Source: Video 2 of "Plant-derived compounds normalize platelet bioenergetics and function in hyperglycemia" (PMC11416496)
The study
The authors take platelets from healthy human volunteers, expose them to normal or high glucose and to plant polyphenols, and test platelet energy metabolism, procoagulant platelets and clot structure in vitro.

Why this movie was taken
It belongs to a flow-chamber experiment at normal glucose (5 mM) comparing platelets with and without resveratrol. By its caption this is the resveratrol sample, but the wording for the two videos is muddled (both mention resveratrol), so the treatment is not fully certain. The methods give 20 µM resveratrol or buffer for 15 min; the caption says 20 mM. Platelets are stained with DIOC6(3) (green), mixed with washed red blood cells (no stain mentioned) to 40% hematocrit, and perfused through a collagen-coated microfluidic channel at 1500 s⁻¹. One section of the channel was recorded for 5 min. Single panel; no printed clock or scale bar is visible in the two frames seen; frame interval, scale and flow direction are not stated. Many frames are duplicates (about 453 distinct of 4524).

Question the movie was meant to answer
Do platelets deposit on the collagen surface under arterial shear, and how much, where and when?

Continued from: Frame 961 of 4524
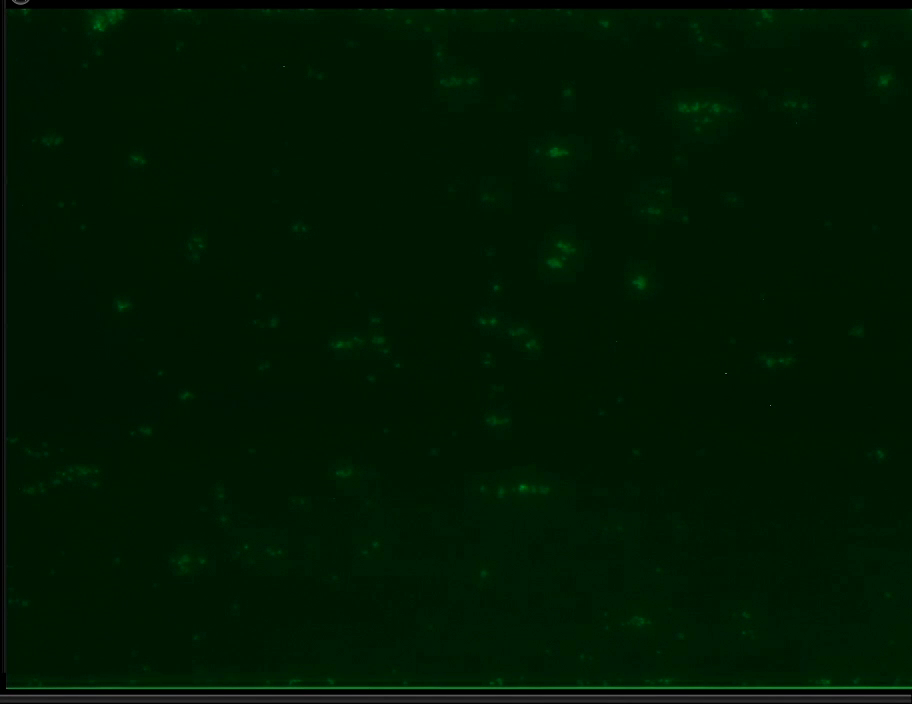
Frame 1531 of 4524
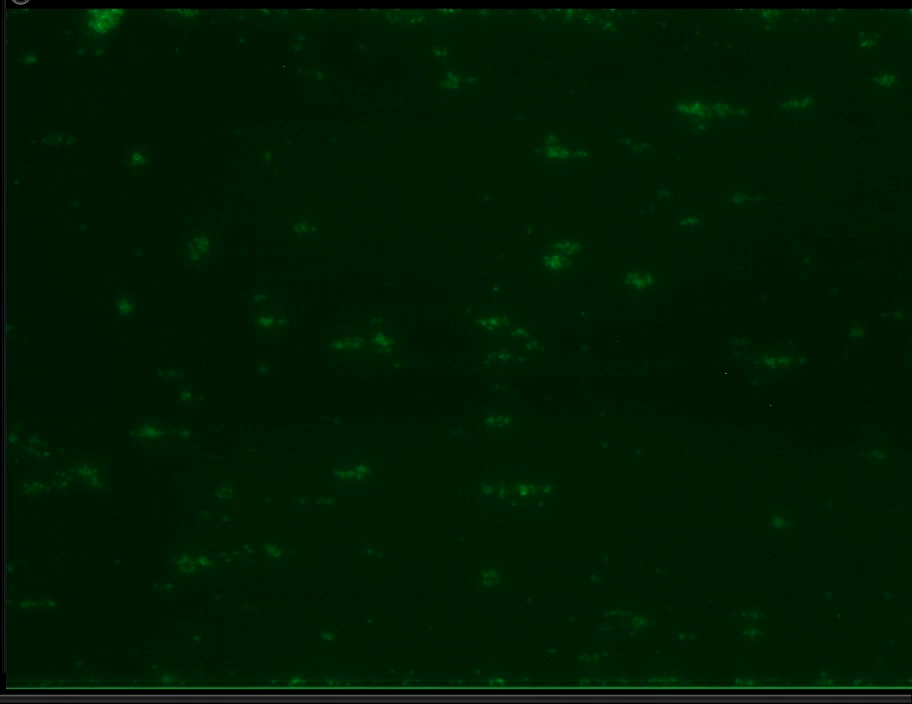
Platelets now enlarge established aggregates more than they found new ones. By about 100 seconds, if the file spans five minutes, most founder clusters hold their positions and gain DIOC6(3)-bright grains gradually; bright coverage nearly doubles, from about 2% to 4% of the surface. A compact mid-channel cluster broadens into several spots, and the larger neighbouring pair fills in. Peak signal also rises in most of the large aggregates, so cells are probably packing more densely or stacking as well as spreading, though one focal plane cannot separate these.

Clusters extend far more toward the end in which early contacts crept than the other way. This is probably downstream, where slower flow behind a founder and its released ADP and thromboxane could favour capture. The largest mass grows beside one side margin, possibly helped by lower shear there.

Platelets also still leave: one loose group largely disperses within several seconds around the middle of the interval, other grains fade, and the long beaded row barely grows. Unequal αIIbβ3 engagement could explain this, but local collagen density could too. Much collagen stays bare, and the slight patchy background rise is not deposition.

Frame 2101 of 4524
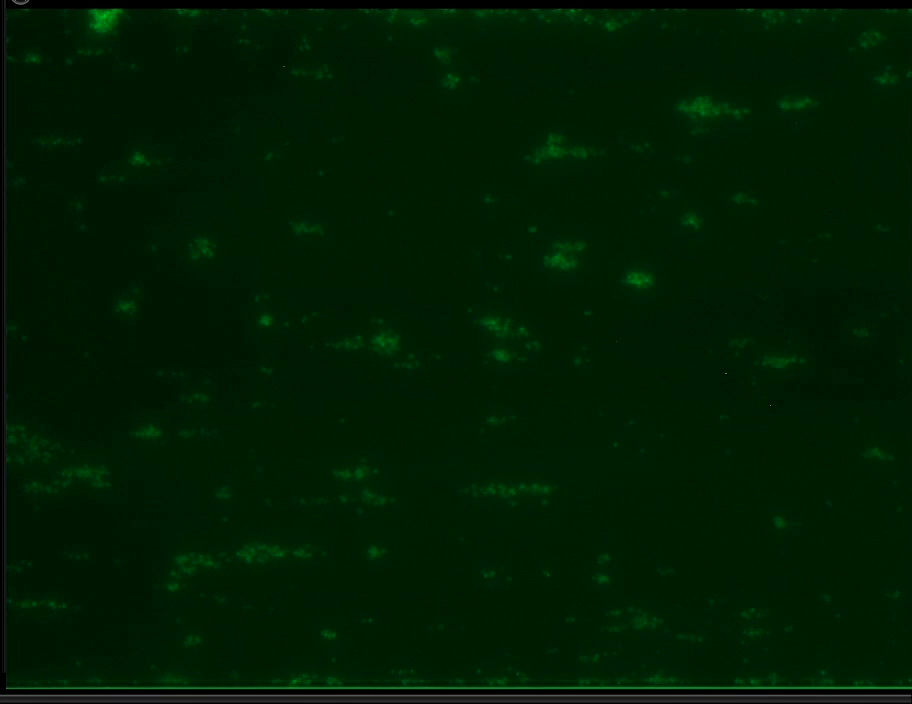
Platelets are consolidating their aggregates: by about 140 seconds, if the file spans five minutes, recruitment fills gaps between neighbouring clusters. Two beaded rows become denser, one as DIOC6(3)-bright cells gradually fill the sparse bridge between its clusters. Arrested platelets probably offer fresh adhesive surface through fibrinogen or von Willebrand factor held by αIIbβ3.

A few rows lengthen at both ends, which wake capture alone would not give, so the underlying collagen probably guides some growth. Over the whole field, however, added cells still lie several times more often on the downstream side of an aggregate than upstream, so capture in the wake remains the stronger pattern. Some compact aggregates also brighten without spreading much. This suggests denser packing or some thickening, though focus or greater dye signal per cell could contribute.

Stability remains uneven. One isolated cluster near a side margin holds for most of the interval, then loses about half its signal over the last ten seconds or so, probably by detachment, while another mid-channel group thins and a founder loses its trailing cells. New grains still land and seed a row beside an older cluster, so deposition outpaces loss, yet most collagen remains bare.

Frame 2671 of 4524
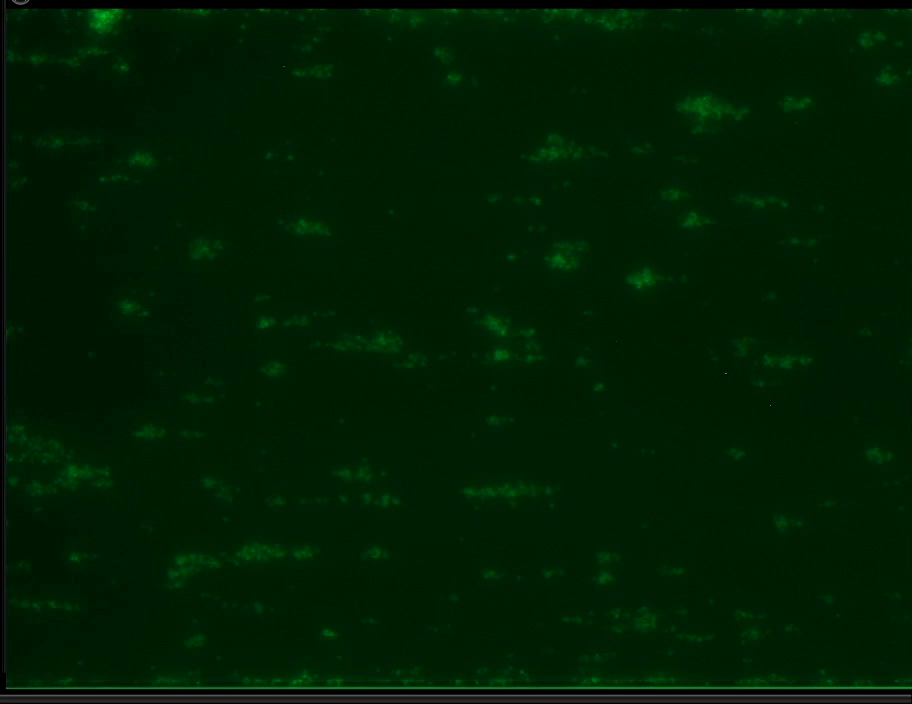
Platelets keep enlarging and knitting together existing aggregates, now about 177 seconds in if the file spans five minutes. One compact founder gains a short trail of DIOC6(3)-bright cells within about ten seconds, largely keeps it, and then adds more late in the interval, so recruitment comes in bursts rather than at a steady rate. Nearby, a faint grain builds gradually into a small cluster, showing that late-captured platelets can still become founders.

Most new tails lie on the downstream side, in keeping with capture in a founder's wake, where slower flow and released ADP could help. One row instead fills and lengthens on the upstream side, so the collagen beneath probably contributes too. A few separate grains also settle in the gap between the broad mid-channel aggregate's flank cluster and its downstream neighbour.

A close pair of clusters merges, but peak signal has levelled off in most aggregates, so growth is now mostly lateral. The long beaded row barely lengthens, while some faint grains and small clusters thin or vanish. Gains exceed losses about fivefold, and whether resveratrol limits them needs the control.

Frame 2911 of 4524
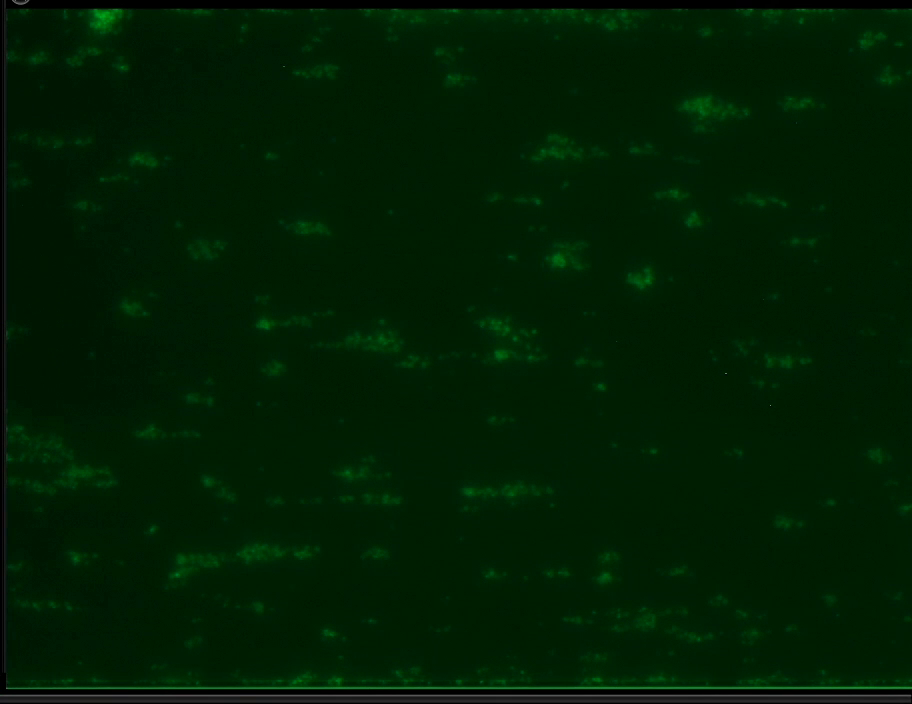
Platelets are still adding more than they lose, though more slowly: by about 193 seconds, if the file spans five minutes, area gained exceeds area lost roughly threefold, mostly in small additions to existing aggregates. One founder brightens gradually as DIOC6(3)-bright cells close the gap to its tail, and another cluster links to the short row beside it. Single cells also form a broken beaded line across much of the gap between the broad mid-channel aggregate's flank cluster and its downstream neighbour. αIIbβ3 bridging between neighbours probably drives this joining.

Two other aggregates become more compact. One loses its trailing cells and flank grains while its core persists; another narrows. Loosely held outer platelets may be washing away, or actomyosin contraction may be drawing cells inward, and the loss of separate grains favours shedding for at least part of the change.

A few late grains still take hold on bare collagen, including one that builds up over several seconds, while others fade. One broad cluster dims without moving: platelets may have left, but focus drift or mitochondrial depolarisation could also lower the dye signal. The long beaded row thins slightly at its sparse end.

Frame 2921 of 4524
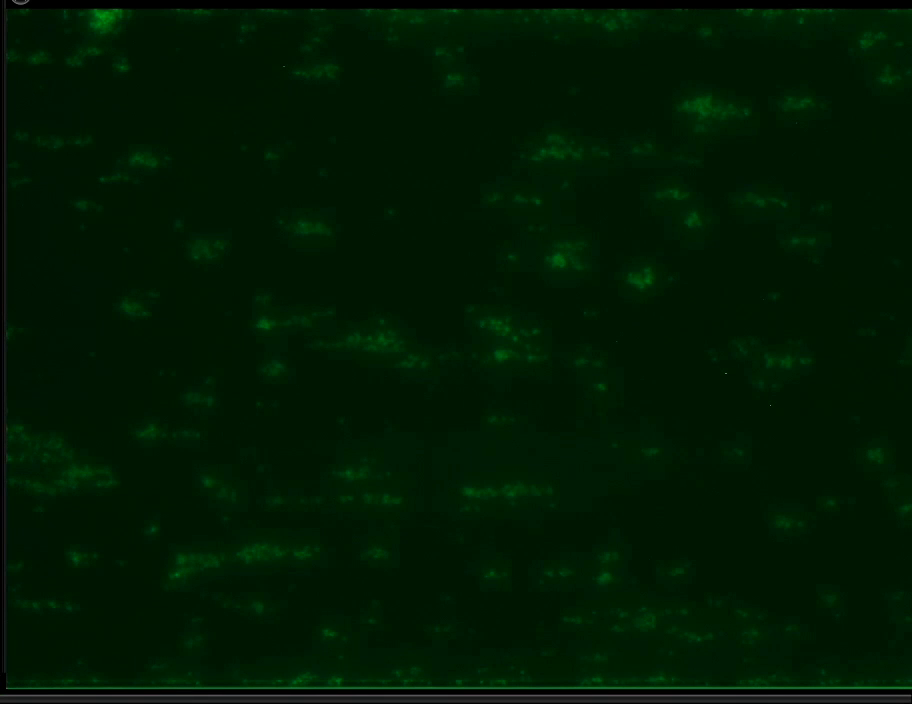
Platelets hold their aggregates essentially unchanged over this short step, probably under a second if the file spans five minutes. Founders, their tails and the long beaded rows keep their positions and outlines in the DIOC6(3) signal, so platelet–collagen and platelet–platelet bonds together are resisting arterial shear. None of the larger clusters is seen to join, shed cells or contract, which fits the slower remodelling described before, taking seconds or longer.

The background darkens across the whole channel at once and fine detail softens into blocks around the clusters. This looks like re-encoding of the video, so the slight fading of dim grains should not be read as detachment or mitochondrial depolarisation. A few faint spots on bare collagen also look different, including near one end of a sparse row, but without persistence they cannot be counted as new captures or losses.

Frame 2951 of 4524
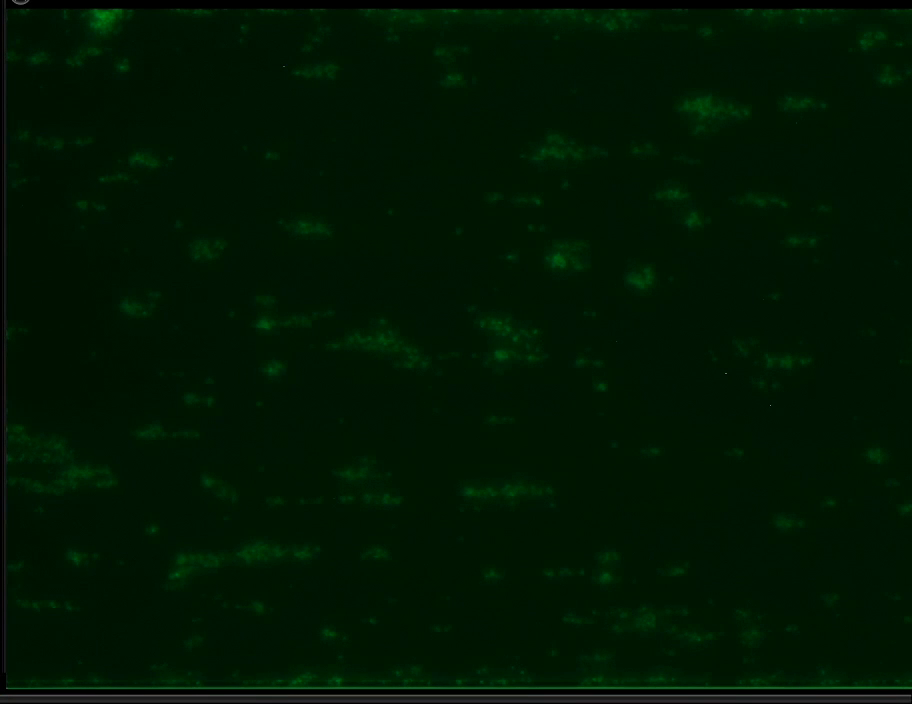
Platelets mostly hold their aggregates over this roughly two-second interval, if the file spans five minutes, but one join appears. The sparse gap between a broad mid-channel aggregate and the small cluster at its flank fills with DIOC6(3)-bright signal in one abrupt step, then stays filled in the following views, so the two now form a nearly continuous sloping chain. One or a few newly captured platelets, probably held through αIIbβ3 to neighbours on both sides, would explain this better than slow contraction, because neither cluster visibly moves toward the other. Recovered image detail could contribute.

Elsewhere, founders and beaded rows keep their places. The soft blocks around clusters clear and some dim paired grains become distinct again, supporting re-encoding rather than platelet loss as the cause of the earlier fading. The slight dimming of compact aggregates is therefore weak evidence for cell loss or depolarisation. One faint new spot on bare collagen appears only at the end, so its capture is unproven.

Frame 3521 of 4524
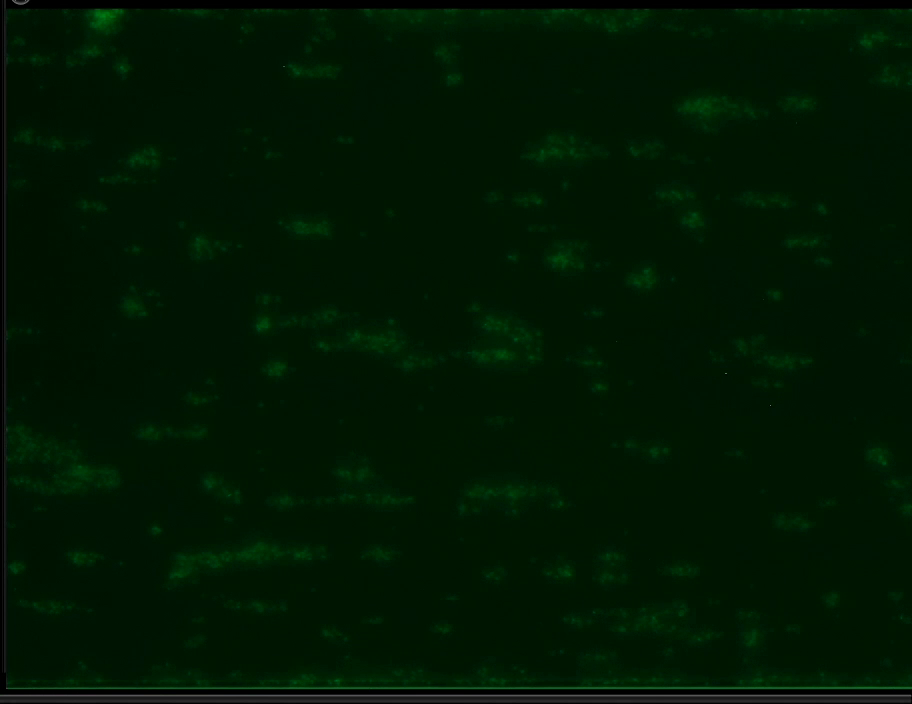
Platelets continue net growth, mainly by linking and widening aligned aggregates: by about 233 seconds, if the file spans five minutes, area gained exceeds area lost nearly fourfold. DIOC6(3)-bright cells gradually fill a sparse mid-channel row into an almost continuous line. Beside a dense row, captured cells first appear under one end, then along its flank and beyond the other end, so recruitment also works sideways, not only in a downstream wake. This growth probably reflects αIIbβ3 bridging plus nearby collagen.

The broken line of single cells between the sloping chain and its downstream neighbour closes into a faint bridge, but the chain's flank cluster dims and its recent join thins, so that link is less secure. One faint isolated cluster also fades steadily, probably by shedding.

Peak signal drifts slightly down, so nothing here points to thickening, and the same slow dimming late in the companion recording suggests a dye or bleaching effect. Much collagen remains bare.

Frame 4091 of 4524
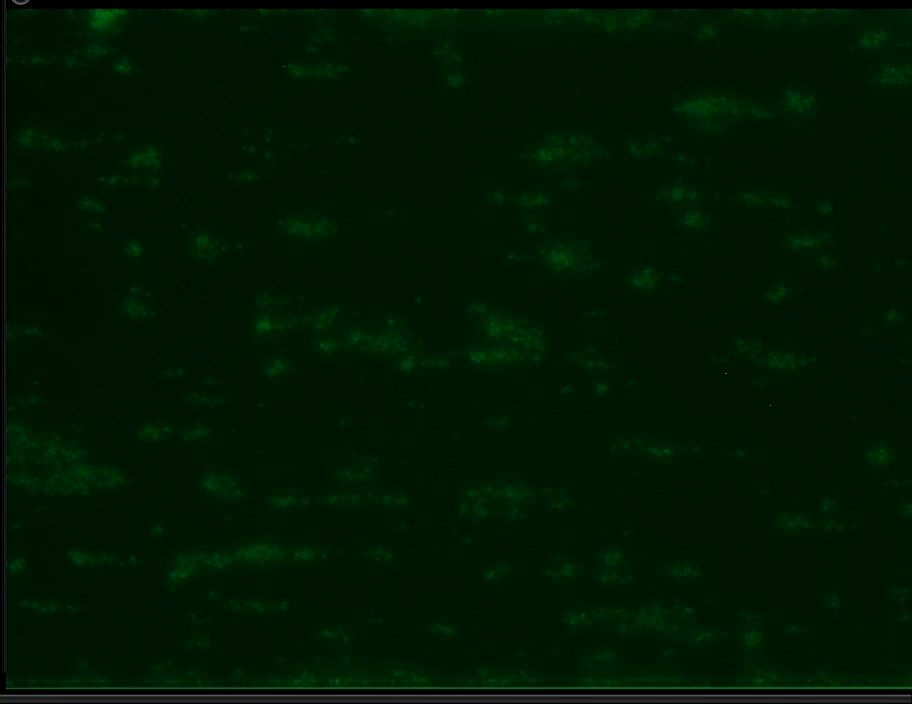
Platelets are spreading their foothold laterally while still swapping members, and area gained exceeds area lost about fourfold by about 271 seconds, if the file spans five minutes. Near one side margin, a compact cluster gains a sparse tail of DIOC6(3)-bright cells, and a faint mid-channel grain becomes a compact founder. The dense row that was gaining cells along its flank becomes a broader, more even band as its original line dims. Flank cells probably attach through αIIbβ3 or to adjacent collagen while some first-line cells leave, though focus or dye changes could also dim the line.

Joins remain reversible: the faint bridge between the sloping chain and its neighbour lasts most of the interval, then opens late at its downstream end, while the chain's flank cluster brightens again and grows a row of cells toward the gap. Another short row splits as its middle empties.

Several new grains persist on bare collagen, so the supply of adhesive platelets is not exhausted. Peak signal still gives little sign of thickening; whether resveratrol restrains it needs the control.

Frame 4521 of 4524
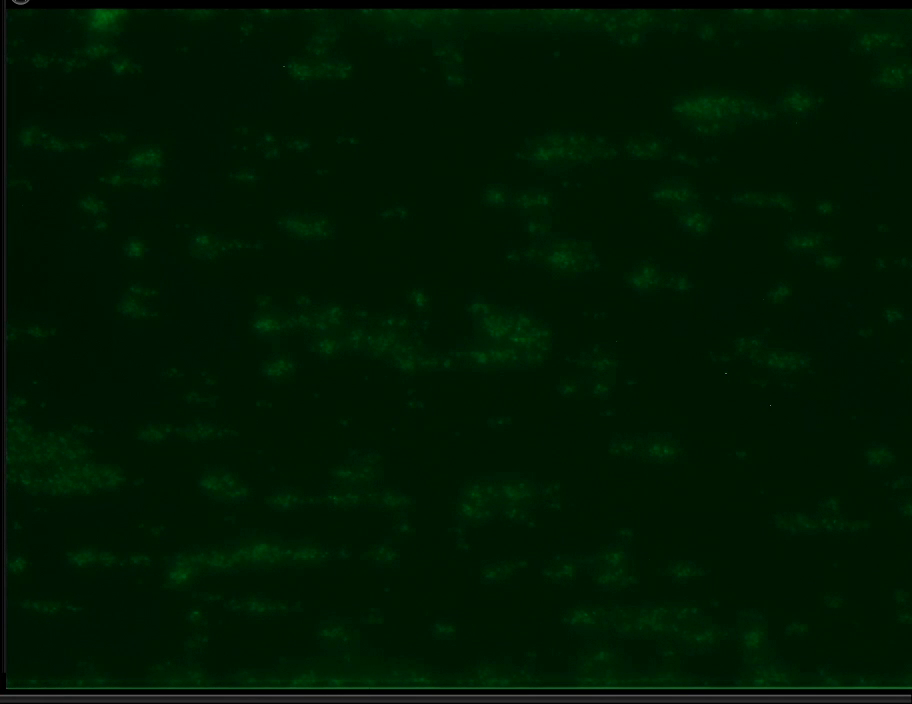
Platelets are still recruiting at the end of the recording, near 300 seconds if the file spans five minutes, mostly by extending and joining existing aggregates, although losses now reach about half of gains. Two compact founders gain tails of DIOC6(3)-bright cells on the same side, a split row fills its gap, and a grain beside the sloping chain gradually becomes a small, lasting cluster. The chain's bridge to its neighbour, open earlier, is nearly continuous again, so that site still captures cells, probably through αIIbβ3 or exposed collagen.

Turnover persists: one row loses cells at its end and thins in the middle, a broad cluster's tail thins, and a small group near a side margin dims.

Platelets therefore do deposit under arterial shear: the first lasting captures begin about nine seconds in, a few dozen cells are held by about 25 seconds, and patchy, flow-aligned aggregates then grow at a slowing rate without reaching a clear plateau. Aggregates brighten until about 140 seconds and spread mainly sideways and downstream afterwards, leaving most collagen bare. In the companion recording, platelets cover more than twice this area by the same time, but the muddled labels leave it unclear which sample had resveratrol.

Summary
Flowing platelets grip exposed collagen, probably first through GPIb and von Willebrand factor. In other work, GPVI and α2β1 then signal and secure them, and ADP, thromboxane and αIIbβ3 recruit more cells; none of these molecules is visible here. Times assume the file spans five minutes.

For about 5 seconds the collagen stays bare while diffuse fluorescence clears from mid-channel outward, probably as incoming blood replaces or masks dye-rich fluid; the companion recording opens the same way. Soft spots then appear. Several creep the same way along the channel, probably downstream, and by about 9 seconds the first of them stops and stays. By 25 seconds a few dozen platelets are scattered over the surface, many holding their place while dimmer ones turn over. By 64 seconds early-held cells have become founders of small aggregates. Up to about 140 seconds these both spread and brighten, so cells probably pack or stack as well as spread. Afterwards growth is mainly lateral and downstream: rows fill, gaps close and tails form. Cells keep leaving throughout, but gains exceed losses in every long interval, by about fivefold near 177 seconds and twofold at the end. Most collagen remains bare.

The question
Yes, platelets deposit on collagen under the stated arterial shear. The movie answers this clearly for whether and where, and partly for when and how much. Frame 51 shows no recognisable deposit, frame 391 shows scattered captured cells, and frames 2911 and 4521 show many aggregates across the channel, most of them elongated along the flow, some beside the side margins. Lasting capture begins about 9 seconds in, and deposition slows but has no clear plateau by the end. Bright coverage is roughly 2% at 64 seconds, 5% at 140 seconds and 7% at 193 seconds; at the end it is between about 10% and 17%, depending on the brightness cut. No scale or printed clock fixes size or time.

The companion recording, measured the same way, reaches about 29% to 41% near its end, more than twice as much. Resveratrol reducing deposition would fit, and in other work 0.25 mM resveratrol halved thrombus formation on collagen in healthy blood (PMC9026466). But both captions mention resveratrol, and these are single recordings, so the difference cannot be assigned to the treatment.

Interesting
Aggregates lengthen far more on the side toward which early contacts crept: several times more new area adjoins that side than the other, while sideways growth is about even. Capture in a founder's wake, or cells creeping before arrest, could produce this. A loose file of founders across the flow, and a few rows that grow upstream, suggest that collagen layout also matters. The direction is clear; the cause is uncertain. Imaging the collagen beforehand, or reversing flow partway, would separate these.

Joins and founders are unequally stable: a bridge between two mid-channel aggregates formed from single cells, opened and largely re-formed, while many cores persisted. Unequal αIIbβ3 engagement or local collagen density could explain this. I am fairly sure of the turnover, less of its cause. Tracking sparsely labelled platelets with an activated-αIIbβ3 probe, with and without P2Y12 blockade, would test it.

Many aggregates look broader but dimmer at the end than at frame 2911. Part of the dimming is a step in the video just after that frame, and the slower remainder also occurs in the companion recording, so bleaching or dye loss is the simplest explanation. Loss of mitochondrial potential, which DIOC6(3) partly reports and which accompanies the procoagulant state, remains possible with low confidence. A potential-independent platelet label with annexin V and z-stacks would distinguish these.

